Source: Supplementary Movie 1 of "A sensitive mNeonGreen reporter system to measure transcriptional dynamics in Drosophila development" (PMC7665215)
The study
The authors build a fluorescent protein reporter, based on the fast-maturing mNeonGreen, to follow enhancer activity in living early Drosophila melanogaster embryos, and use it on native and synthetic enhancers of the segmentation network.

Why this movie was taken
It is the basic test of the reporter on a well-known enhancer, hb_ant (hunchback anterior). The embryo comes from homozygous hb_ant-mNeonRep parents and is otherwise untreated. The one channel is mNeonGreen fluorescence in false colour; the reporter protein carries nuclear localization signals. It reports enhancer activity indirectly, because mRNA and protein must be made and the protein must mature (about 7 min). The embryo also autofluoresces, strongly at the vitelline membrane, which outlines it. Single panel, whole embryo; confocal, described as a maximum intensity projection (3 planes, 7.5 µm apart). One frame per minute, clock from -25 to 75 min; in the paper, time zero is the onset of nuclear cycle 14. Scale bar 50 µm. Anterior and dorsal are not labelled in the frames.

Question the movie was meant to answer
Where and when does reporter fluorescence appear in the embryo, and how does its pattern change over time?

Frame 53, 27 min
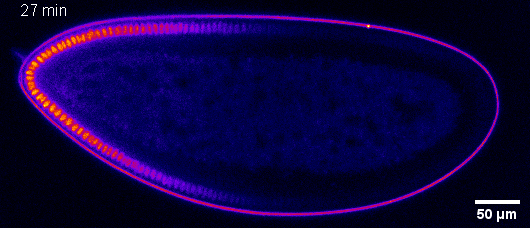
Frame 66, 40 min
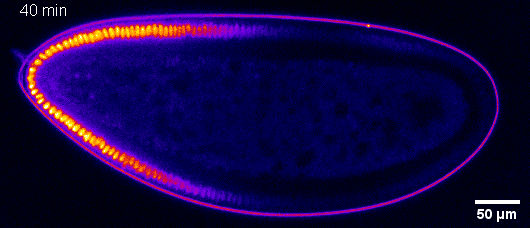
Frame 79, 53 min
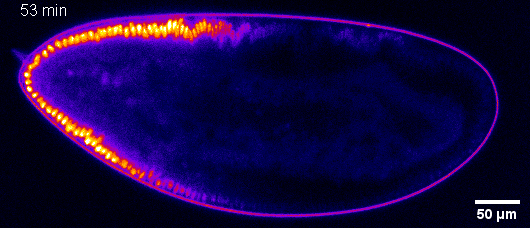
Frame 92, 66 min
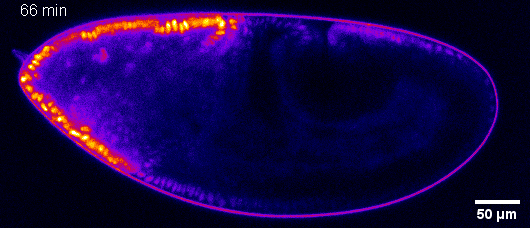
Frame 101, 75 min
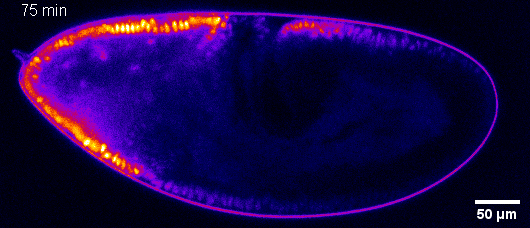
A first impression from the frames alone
Hb_ant reporter appears in a late posterior domain whose ventral-derived part is still brightening after the head has levelled off. Frames show a very weak band dorsally from about 30 min and a fainter ventral one from about 36 min. Nuclei later round the posterior pole (57-63 min) and form a dorsal sheet that gets much brighter by 72-75 min. Head nuclei stop brightening from about 46 min, so the two domains differ in timing. The enhancer is named for anterior activity; established work has endogenous posterior hunchback arising in mid cycle 14 without direct Bicoid input. Inference: this fragment with its promoter may carry a separate, later posterior activity. The gain could also come from crowding, nuclear re-import, a change of depth or an effect of the insertion line.

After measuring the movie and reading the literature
Hunchback reporter's weak, late posterior stripe, already reported
The hunchback 'anterior' enhancer also lights up a weak band near the tail end of the fly embryo about 20 minutes after the head; the authors already plot this band, and its stronger brightening later in this one movie cannot be separated from cells moving and packing during gastrulation.

What would prove a separate later posterior activity after gastrulation (reporter RNA in the tail, an enhancerless construct, mutants, per-cell totals) is not available. Cause is therefore untested, and the later events rest on one embryo.

The embryo makes reporter in its head first and, about 20 minutes later, in a weak band three quarters of the way to the tail. That band is real. After inverting the false colour and unrolling the cortex, the dorsal posterior rises from 17 min, the posterior-ventral patch from 22 min and the dorsal head from about -3 min. The first reader saw the posterior only at 30-36 min.

It depends on this enhancer as far as can be told. It is missing from 2 of 2 other mNeon movies, where the same measurement finds the Kr stripe, and from 3 of 3 plotted Kr_CD2 embryos. One plot points the other way: Bcd3 rises slightly near the tail, but only to wild-type noise.

It is not new. The authors name 'the weak posterior stripe of hb_ant' and its late start, plot it in Figs 1-3 and show it in 3 of 3 embryos. The endogenous gene has a posterior domain at this stage without direct Bicoid input. The paper omits the ventral patch, having quantified only the dorsal side, and the later sheet.

The later claim is weaker. A labelled dorsal sheet climbs from a net peak of 14.7 at 63 min to 43.7 at 72 min, then stays level. The head did not simply stop: its bright nuclei peak at 51 min, dip to 168 at 66 min and return to 204 at 75 min. The authors' own anterior curves also pause and rise again, which they attribute to leftover mRNA. The timing contrast is thus confounded by gastrulation.

Extending the earlier rise in a straight line gives mixed results. Total posterior signal at 73-75 min, 1625, matches the forecast of 1531-1699. The brightest pixels do not: 101 against 51-54, as packing, brighter cells entering the section, or new transcription would give. The line assumes no mRNA decay, and curved fits are unstable. The ventral patch alone forecasts 11-13, too little for the sheet, and no nucleus was followed from one to the other, so 'ventral-derived' is unproven.

Verdict: a real, already published stripe. Movement, packing and leftover mRNA probably explain most of the late brightening (about 65%); continued transcription stays open.

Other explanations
1. Continuing posterior transcription during germ-band extension. For: local peak and 99th percentile exceed the linear forecasts; with decaying mRNA the forecast would be lower still; the ventral patch alone (forecast 11-13) cannot give a sheet of 43. Against: cells in section change, total posterior signal fits simple continuation, peak levels off at 72-75 min, head also re-brightens. About 30%, may coexist with the main explanation. Untested.

2. Crowding or change of depth alone, with constant reporter per cell. For: sudden front jump at two of three thresholds, peak density up more than the total. Against: signal was still rising at 45 min. About 20% as sole cause. Untested per cell.

3. Insertion site or promoter background. Against: 2 of 2 control movies and 3 of 3 plotted Kr_CD2 embryos lack the band. For: the tiny Bcd3 posterior rise in Fig. 2g, at noise level. About 3%. No enhancerless construct.

4. Autofluorescence or bleaching. Against: wild-type embryo about 5 A.U. with no stripe; dorsal posterior controls drift down. Below 2%.

5. 'Ventral-derived' label. Not shown: no lineage marker, no nucleus followed from patch to sheet. Ventral midline nuclei at 36-45 min should be mesoderm precursors that invaginate (established knowledge, not seen here).

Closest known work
Nearest: PMC7665215 (source, opened) reports the late weak posterior stripe of this very construct. Left as new: only an undescribed ventral counterpart and the later brightening, in one embryo, cause untested.

PMC3639989 (passages opened): endogenous hb gains PS4 and posterior domains in mid cycle 14A, independent of direct Bicoid input, from P1 and P2. Same place and time; endogenous locus, not this fragment.

PMC6221364 (passages opened): an hb-MS2 reporter with about 750 bp of the P2 proximal region was expressed in the posterior, more heterogeneously and transiently than in the anterior, at the onset of zygotic transcription. Similar fragment size; earlier, not a late stripe. It assigns the late posterior stripe to P1.

PMC6588347 (passages opened): HbP2-lacZ in early cycle 14; passages read do not mention a posterior stripe.

PMC4532966, PMC9114328, PMC8975551 (passages opened): hb enhancer dynamics, mainly the anterior domain. PMC9114328 cites Margolis 1995, 'Posterior stripe expression of hunchback is driven from two promoters by a common enhancer element', not opened.

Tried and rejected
First contour-based unrolling failed; replaced by a polar ridge search. Cross-correlation jumps of +/-17-33 um/min were treated as mismatches of repeated nuclei. My earlier by-eye estimate of a 95 um front advance in 3 min was tested with thresholds: the front merges with older dorsal tissue from 63 min, and only a 61-62 min jump at two of three thresholds survives, so I no longer lean on it. Quadratic extrapolations were too unstable to use but are reported. Single nuclei could not be followed from ventral patch to dorsal sheet. A Kr_CD2 ventral rise near the pole at 57-60 min looks like yolk reaching the pole; this was not tested further. The MS2 hb_ant movie cannot test the posterior; the Bcd3 MS2 movie was opened but not analysed. Searches found no paper on late posterior activity of the isolated fragment; older key papers are not in the open collection.

